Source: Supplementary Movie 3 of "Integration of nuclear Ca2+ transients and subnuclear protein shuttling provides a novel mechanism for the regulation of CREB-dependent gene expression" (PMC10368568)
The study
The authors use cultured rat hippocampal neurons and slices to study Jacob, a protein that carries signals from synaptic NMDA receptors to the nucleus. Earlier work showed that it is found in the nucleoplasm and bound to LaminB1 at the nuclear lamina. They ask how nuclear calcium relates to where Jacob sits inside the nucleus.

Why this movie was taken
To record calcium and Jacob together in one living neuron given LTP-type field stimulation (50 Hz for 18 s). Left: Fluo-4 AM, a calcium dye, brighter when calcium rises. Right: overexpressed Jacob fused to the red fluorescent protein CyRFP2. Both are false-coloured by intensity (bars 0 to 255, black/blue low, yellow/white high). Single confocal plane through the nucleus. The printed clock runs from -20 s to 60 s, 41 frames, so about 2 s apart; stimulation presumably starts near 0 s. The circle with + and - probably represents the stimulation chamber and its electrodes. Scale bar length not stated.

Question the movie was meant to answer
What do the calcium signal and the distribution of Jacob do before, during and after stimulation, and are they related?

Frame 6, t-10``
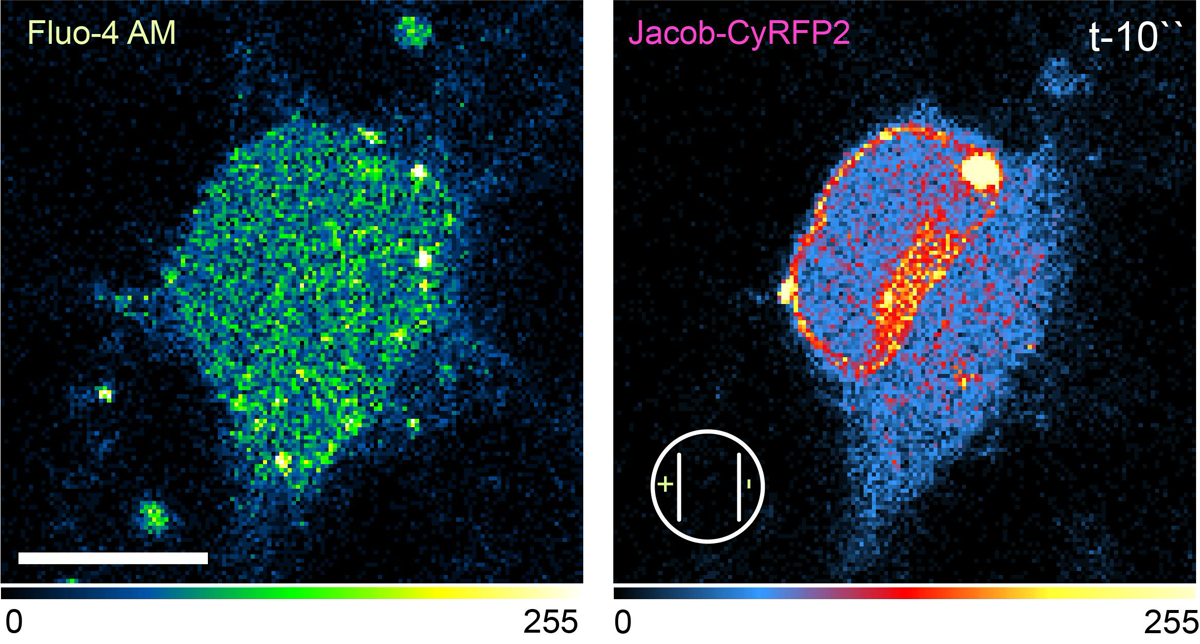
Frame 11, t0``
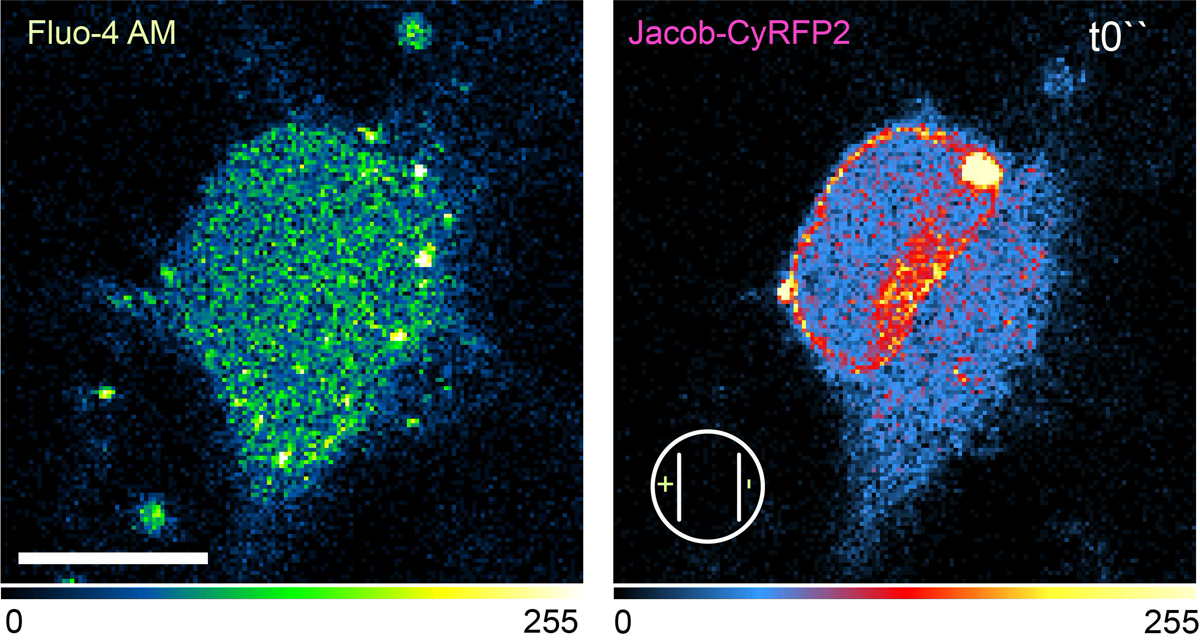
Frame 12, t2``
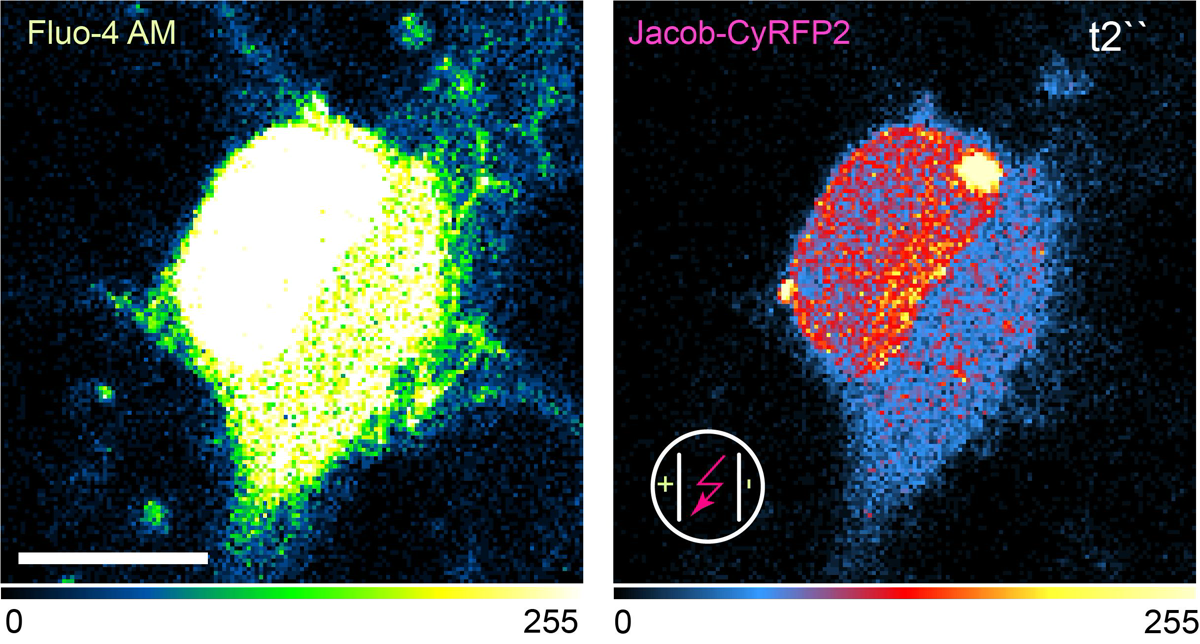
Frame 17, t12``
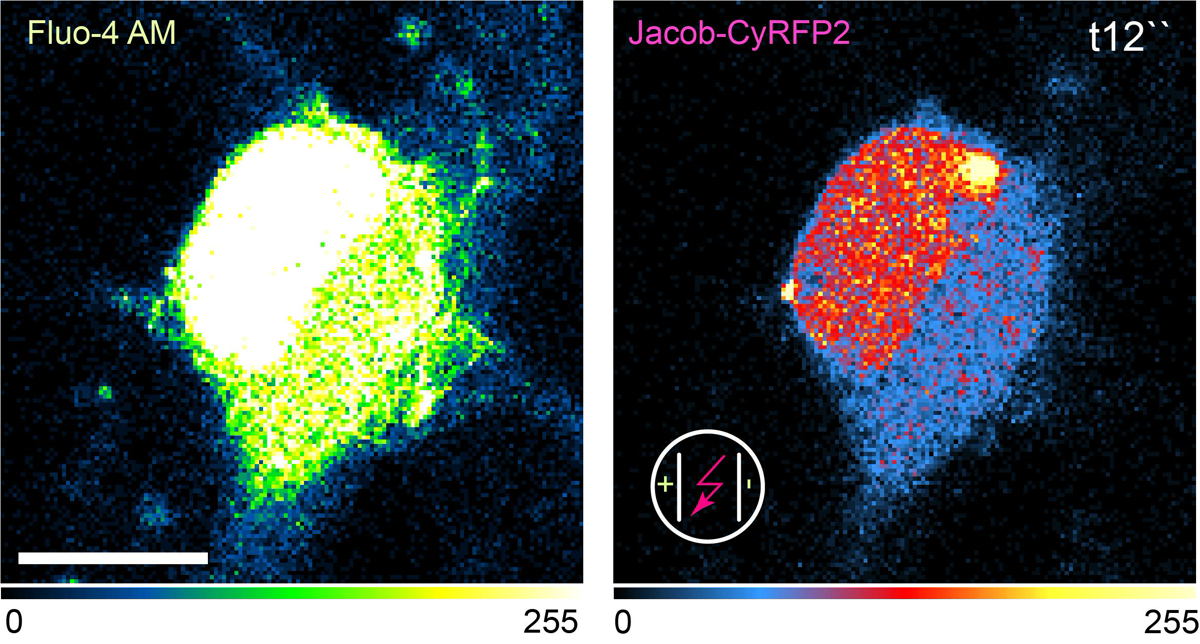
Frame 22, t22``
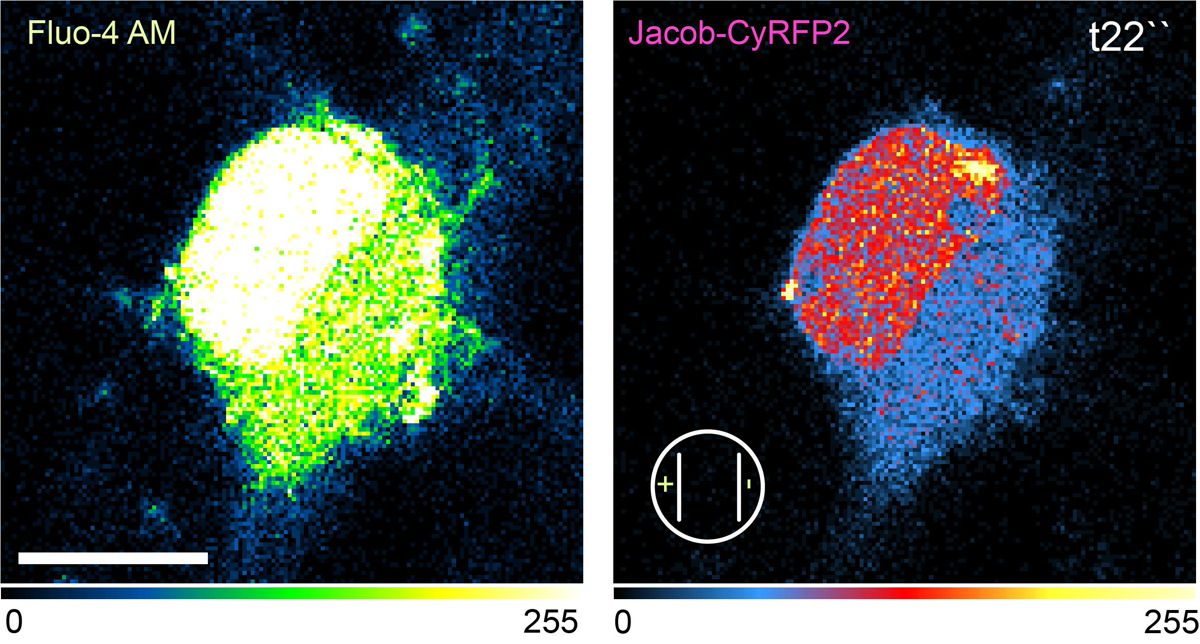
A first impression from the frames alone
Jacob leaves the nuclear lamina within seconds of the calcium surge. Seen: at 0 s Jacob lines a sharp rim and band. At 2 s, with nuclear Fluo-4 saturated, both have lost about half their excess over the nucleoplasm. By 6 s they have almost merged with a nucleoplasm that has nearly doubled, while cytoplasmic Jacob does not fall. Known from earlier work: Jacob exists free in the nucleoplasm and bound to LaminB1. Inference: a calcium rise quickly weakens lamina tethering and releases a stored nuclear pool, much faster than expected from new transport of Jacob from synapses. Focus drift is a poor explanation, because the rim disappears while the nucleoplasm brightens and the nuclear outline stays in place.

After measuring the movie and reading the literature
Calcium surge frees Jacob from the nuclear edge
In the one stimulated neuron of this movie, the signalling protein Jacob leaves the thin edge of the nucleus and fills its interior within about four seconds of a calcium surge, then partly returns, which is the main result of the paper the movie comes from.

What is untested comes first. Nuclear calcium was not selectively buffered, no lamin-binding mutant, lamin marker or inert nuclear protein was imaged, and stimulation is shown in only one neuron here. So this movie shows timing, not cause.

What is seen, in 1 of 1 stimulated neuron: Jacob-CyRFP2 starts as a thin nuclear rim and a broader band facing the cytoplasm. In the first frame of the pulse train the rim's excess over the neighbouring nucleoplasm falls from 74 to 26 units, and by 4 s it is gone. The nucleoplasm goes from 64 to 121 by 6 s, while the cytoplasm does not fall. The nucleus stays in place to 0.3 pixel. Most of the lost contrast is filling of the nucleoplasm; the rim itself dims by about a fifth, and the band hardly dims at all.

The main artefact is Fluo-4 leaking into the red detector, since both are excited at 488 nm. Leakage exists: about 0.045 red units per Fluo-4 unit outside the nucleus. Two dark nuclear holes brighten by 17-19 units at 2 s, so up to half of the nucleoplasmic rise in that frame could be leakage or blur; by 4-8 s the holes are up by 3 and 11 against about 55. Leakage cannot dim a rim.

Movie 2, Jacob-GFP without the dye, gives the count: the rim fell in 11 of 11 spontaneous core rises and no comparable drop occurred in 30 quiet steps. That is one cell without a calcium readout. The FRAP movie shows only small fluctuations.

The link to calcium comes from the paper: ionomycin, ifenprodil and stimulated Jacob-GFP cells, n = 6. Ionomycin lowers the Jacob-LaminB1 signal only partly. Rapid exchange at the rim makes emptying in seconds plausible. Direct calcium action on the Jacob-LaminB1 bond is untested. The plane gains signal overall, 93 to 120, so out-of-plane lamina must contribute or some import occurs; Fluo-4 clips, so no dose relation can be read.

This is the source paper's headline: abstract, Results citing this movie, Fig. 4 and the Fig. 6 model. The earlier lamina paper had docking but, in passages read, no calcium-driven release. New here are only a rim trace for this cell and leakage limits. A slow bright clump was weakened by its neighbour's behaviour and a coincident image shift.

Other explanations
1. Fluo-4 leakage into red. Both dyes are excited at 488 nm and collected at 520-550 and 570-615 nm. Leakage is real: extranuclear slope 0.043-0.052, r about 0.5-0.6. At a slope of 0.07 it is at most 28% of the nucleoplasmic rise in frames from 28 s on, where mean nuclear Fluo-4 is below 230 (at 28 s 35% of pixels are still clipped). During the train nuclear Fluo-4 is clipped, so this bound cannot be applied directly there; explaining +55 would need a Fluo-4 rise of about 790-920 units. Holes give an independent limit: up to half at 2 s, about a fifth at 4-8 s. Leakage cannot lower the rim; since the edge has less Fluo-4 it could exaggerate the contrast loss by roughly 10-15 units (inference). Movie 2 shows the swap without Fluo-4. Whole effect: about 3%. Minor share, including the cytoplasmic step: about 85%.

2. Focus change: outline fixed, shift 0.3 px or less, nucleoplasm up while rim down, reversible, 11 of 11 opposite-sign events elsewhere. About 3%.

3. Import from cytoplasm or synapses as main source: no cytoplasmic fall, too fast; but no z-stack. About 4%.

4. Brightness change by pH or similar: two fluorophores behave alike and endogenous-protein proximity assays agree. About 3%.

5. Bleaching: 0.34% per s before stimulation; cannot raise nucleoplasm, but contributes to incomplete recovery. Under 1%.

6. Indirect calcium action through a kinase, calmodulin-like sensor or CRM1: not separable here; a variant of the best explanation.

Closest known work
Nearest: PMC10368568 (source, opened): same movie, finding, timing and interpretation. Left as new: only the rim trace for this cell and the leakage limits.

PMC7802242 (opened at keyword passages): Jacob binds LaminB1, depends on GluN2B, leaves the rim with leptomycin B; stacks every 2 min; no calcium-triggered release in seconds in passages read.

PMC8662305 (review, opened at keyword passages): calls it unclear whether the lamina is merely a docking step.

Not opened, listings only: PMC3041791 (Jacob nuclear translocation after LTP-type stimuli), PMC1950097 (calcium crosses the nuclear envelope), PMC2253627 (caldendrin-Jacob).

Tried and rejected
Leakage as whole effect: rejected, but its share of the 2 s frame may reach half. My earlier statement that the nuclear hole stays dark used one hole only; the second brightens by 11-17 units, now reported. Focus or lateral shift as cause of the stimulation response: rejected. Repeated frames: none. Sub-frame timing in the 2 s frame: fraction reached varied 0.50-0.80 by row with no clean trend, scan direction unknown; not used. Calcium dose-response during the train: impossible, Fluo-4 clips. In-plane mass balance: fails, 93 to 120. Pooled rim mask showed little absolute rim loss (119 at 0 s, 125, 115, 112 at 2, 4, 6 s) because it includes neighbouring nucleoplasm; the ridge profile was preferred. Movie 1: small core rise with smaller rim excess at frames 13-14 (rim 158 to 156, core 85 to 93), too small to count.

